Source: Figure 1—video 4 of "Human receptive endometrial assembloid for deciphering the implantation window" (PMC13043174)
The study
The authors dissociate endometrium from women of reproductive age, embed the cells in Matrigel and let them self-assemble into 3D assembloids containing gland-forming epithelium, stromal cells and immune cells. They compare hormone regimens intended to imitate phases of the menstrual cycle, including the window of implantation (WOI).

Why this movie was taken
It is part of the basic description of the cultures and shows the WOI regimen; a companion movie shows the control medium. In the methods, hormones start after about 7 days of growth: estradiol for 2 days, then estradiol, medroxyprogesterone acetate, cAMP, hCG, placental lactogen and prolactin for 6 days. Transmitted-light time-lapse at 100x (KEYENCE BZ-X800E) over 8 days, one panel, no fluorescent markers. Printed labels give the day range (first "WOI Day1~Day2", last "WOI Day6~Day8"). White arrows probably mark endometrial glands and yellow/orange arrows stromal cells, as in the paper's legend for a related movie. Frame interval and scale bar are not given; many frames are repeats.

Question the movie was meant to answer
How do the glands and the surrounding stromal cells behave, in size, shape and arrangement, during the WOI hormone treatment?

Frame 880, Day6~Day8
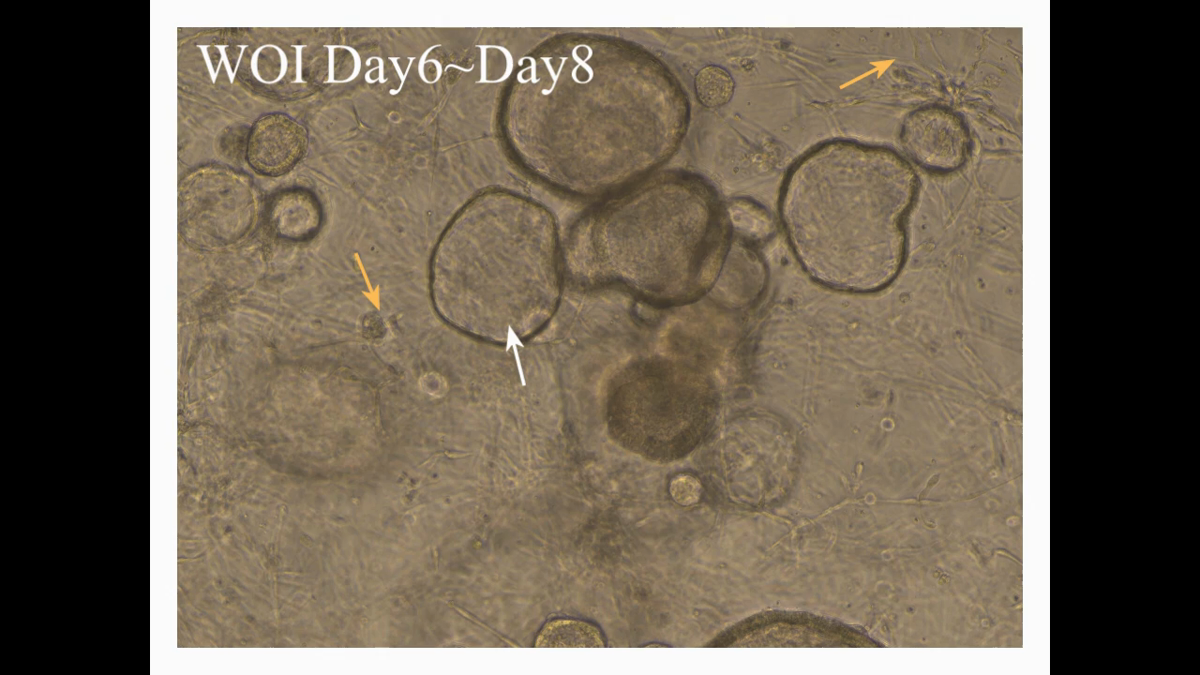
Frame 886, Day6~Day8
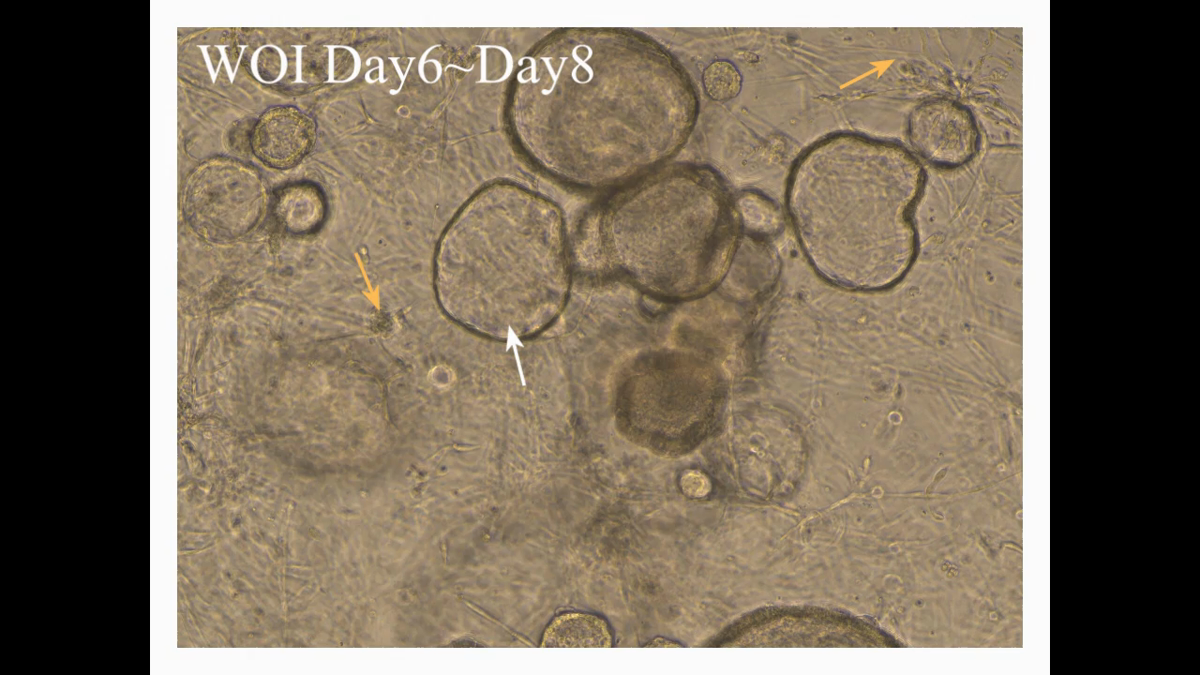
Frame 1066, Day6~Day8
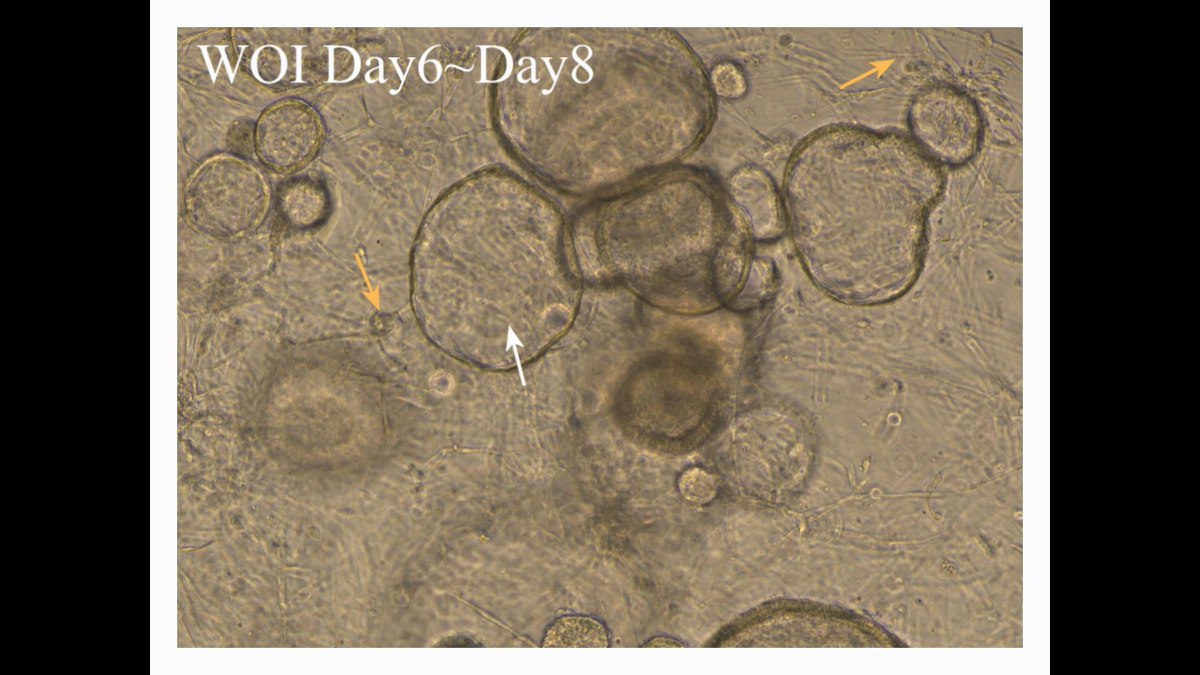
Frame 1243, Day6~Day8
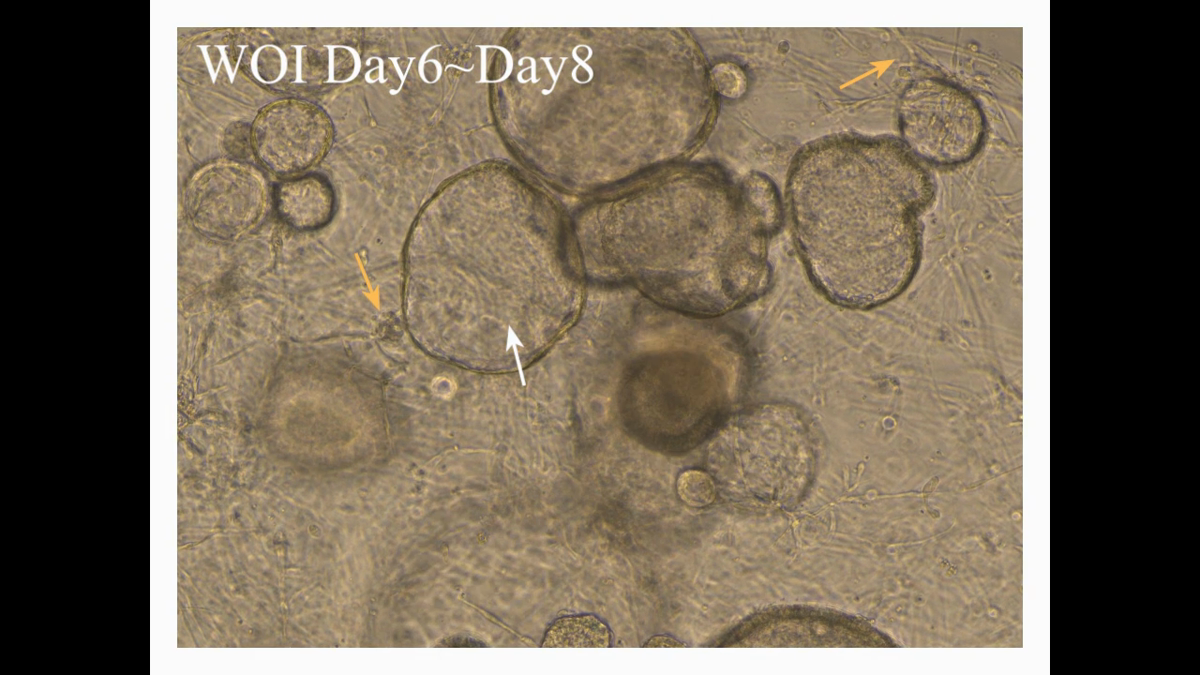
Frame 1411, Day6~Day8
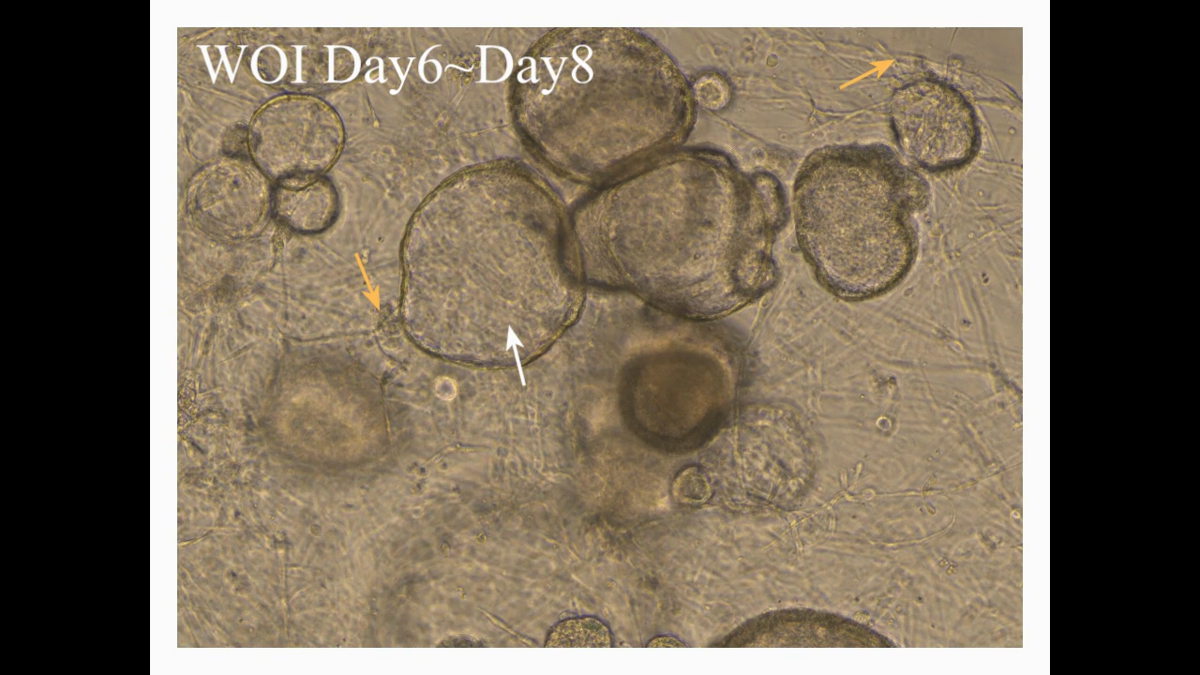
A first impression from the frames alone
Abrupt single-step deflation of one distended gland while its neighbours hold. In the frames, this gland keeps its size through most of Day6~Day8. It is broad at frame 1370, and by 1411 it is narrower by nearly a fifth with a darker, thicker rim. The adjacent white-arrow gland keeps its outline. The notched gland, by contrast, lost volume gradually. A sudden step followed by no refill resembles the rupture or junctional leak known in other pressurised cysts (established knowledge). That this is a tension-limited breach is inference. If such breaches recur, maximum gland size would be set by wall failure as well as by secretion. The recording ends before any refill could show.

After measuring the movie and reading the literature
A swollen womb gland suddenly deflates
Near the end of the recording, one of six large endometrial glands shrank by about a sixth in width between two consecutive images, probably within an hour, and pulled the nearby gel inward; a leak through its wall is the likeliest cause but was not seen.

Endometrial glands in culture are closed epithelial sacs filled with their own secretion. In this recording one of six large glands, the uppermost, loses much of its volume in a single step near the end.

What was not tested comes first. There is no lumen tracer, pressure measurement, junction stain or z-stack. A leak can be inferred but not shown, and a limit set by wall tension is not shown at all.

The step itself is real. With repeated frames removed, the file holds about one image per hour (inferred). Between the image ending at frame 1393 and the one starting at 1396, width falls from 223 to 187 pixels. Both sides move in by roughly 16 to 20 pixels. The dark rim goes from 5 to about 12 pixels thick. A sphere would lose about 40% of its volume. The far background does not move, and a block-wise scan ranks this as the largest local step in the movie.

The surroundings support true shrinkage. A body stuck to the wall travels with it. Gel close on the right moves inward about 8 pixels, then 3 and 2 pixels farther out; the left side moves less than 1 pixel. The nearest values are rough because the pattern changed. Neighbouring glands shift 4 pixels or less and do not visibly swell. This argues against tilt and against emptying into a neighbour.

A brief breach with recoil is the best reading, at about 75%. Active contraction remains open at about 15%, because it too would thicken the rim and pull the gel. Against a simple burst at maximum tension, the width had been nearly level for many hours and had slipped from 227 to 223 pixels beforehand.

Recurrence is weak. Five of six large glands show no such step, and none of three other movies does, though only two are fair tests. Two small side glands shrink together at 1015 and 1150, but they overlap a pair that may turn. One field per condition allows no statement about hormones.

Figure 1, its supplement, the media tables and the passages read do not report it; the legend says glands enlarged. The behaviour is known: mouse pancreas organoids inflate and suddenly collapse within 30 minutes to 2 hours, modelled as rupture. What is added is one example in human endometrium; title and abstract searches found no earlier one.

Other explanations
1. Active contraction of the epithelium, with fluid forced out: about 15%. For: thicker rim and gel pulled inward, which a leak with recoil predicts equally. My first draft said the matrix did not move; that holds only far from the gland and has been corrected. Fluid must still leave within about an hour.
2. Emptying into a touching gland: about 4%. Against: edges of the pair and white-arrow gland move 4 px or less, without clear enlargement; growth in depth would be missed.
3. Tilt, roll or change of depth with constant volume: about 4%. Against: gel drawn in, both sides inward, rest in focus. No z-stack, so not excluded.
4. Splice, stage movement, refocus or medium change: about 1%. True splices at 361, 880 and 886 change the whole frame by 11-12 units, against 4.3 here.
5. Death of the gland alone: about 1%; follow-up is too short to judge.

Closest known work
PMC7903752 (opened at search passages), BMC Biology 2021. Same: cystic organoids inflate then suddenly collapse within 30 min to 2 h, unsynchronised within one culture, modelled as rupture at a critical pressure. Different: mouse pancreas, repeated cycles followed. What is left as new: one example in a human endometrial gland within stroma under WOI hormones, with nearby gel drawn in.
PMC12238380 (abstract only): lumen pressure, nucleation and fusion; not collapse.
PMC13571819 (abstract only): lumen biophysics review.
PMC8523170 (abstract only): human endometrial assembloids; abstract mentions no collapse.
Eight title-and-abstract searches found no endometrial report; full texts could hold one.

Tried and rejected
- Splice, stage or medium change: far background 0.0 px.
- Top scan hits viewed in other movies: growth, out-of-focus or gradual change. A control gland shrinks gradually in Day6-8.
- Split of the pear-shaped gland in Day1-2: gradual.
- Side glands at 1015 and 1150: local, but tracking is noisy (false jump at 1120) and the pair may turn.
- Template tracking of a free particle beside the gland failed (match 0.46-0.50) and is not used; the white-arrow left edge at 1381 (399 px) and its bottom edge are also unstable and not used.

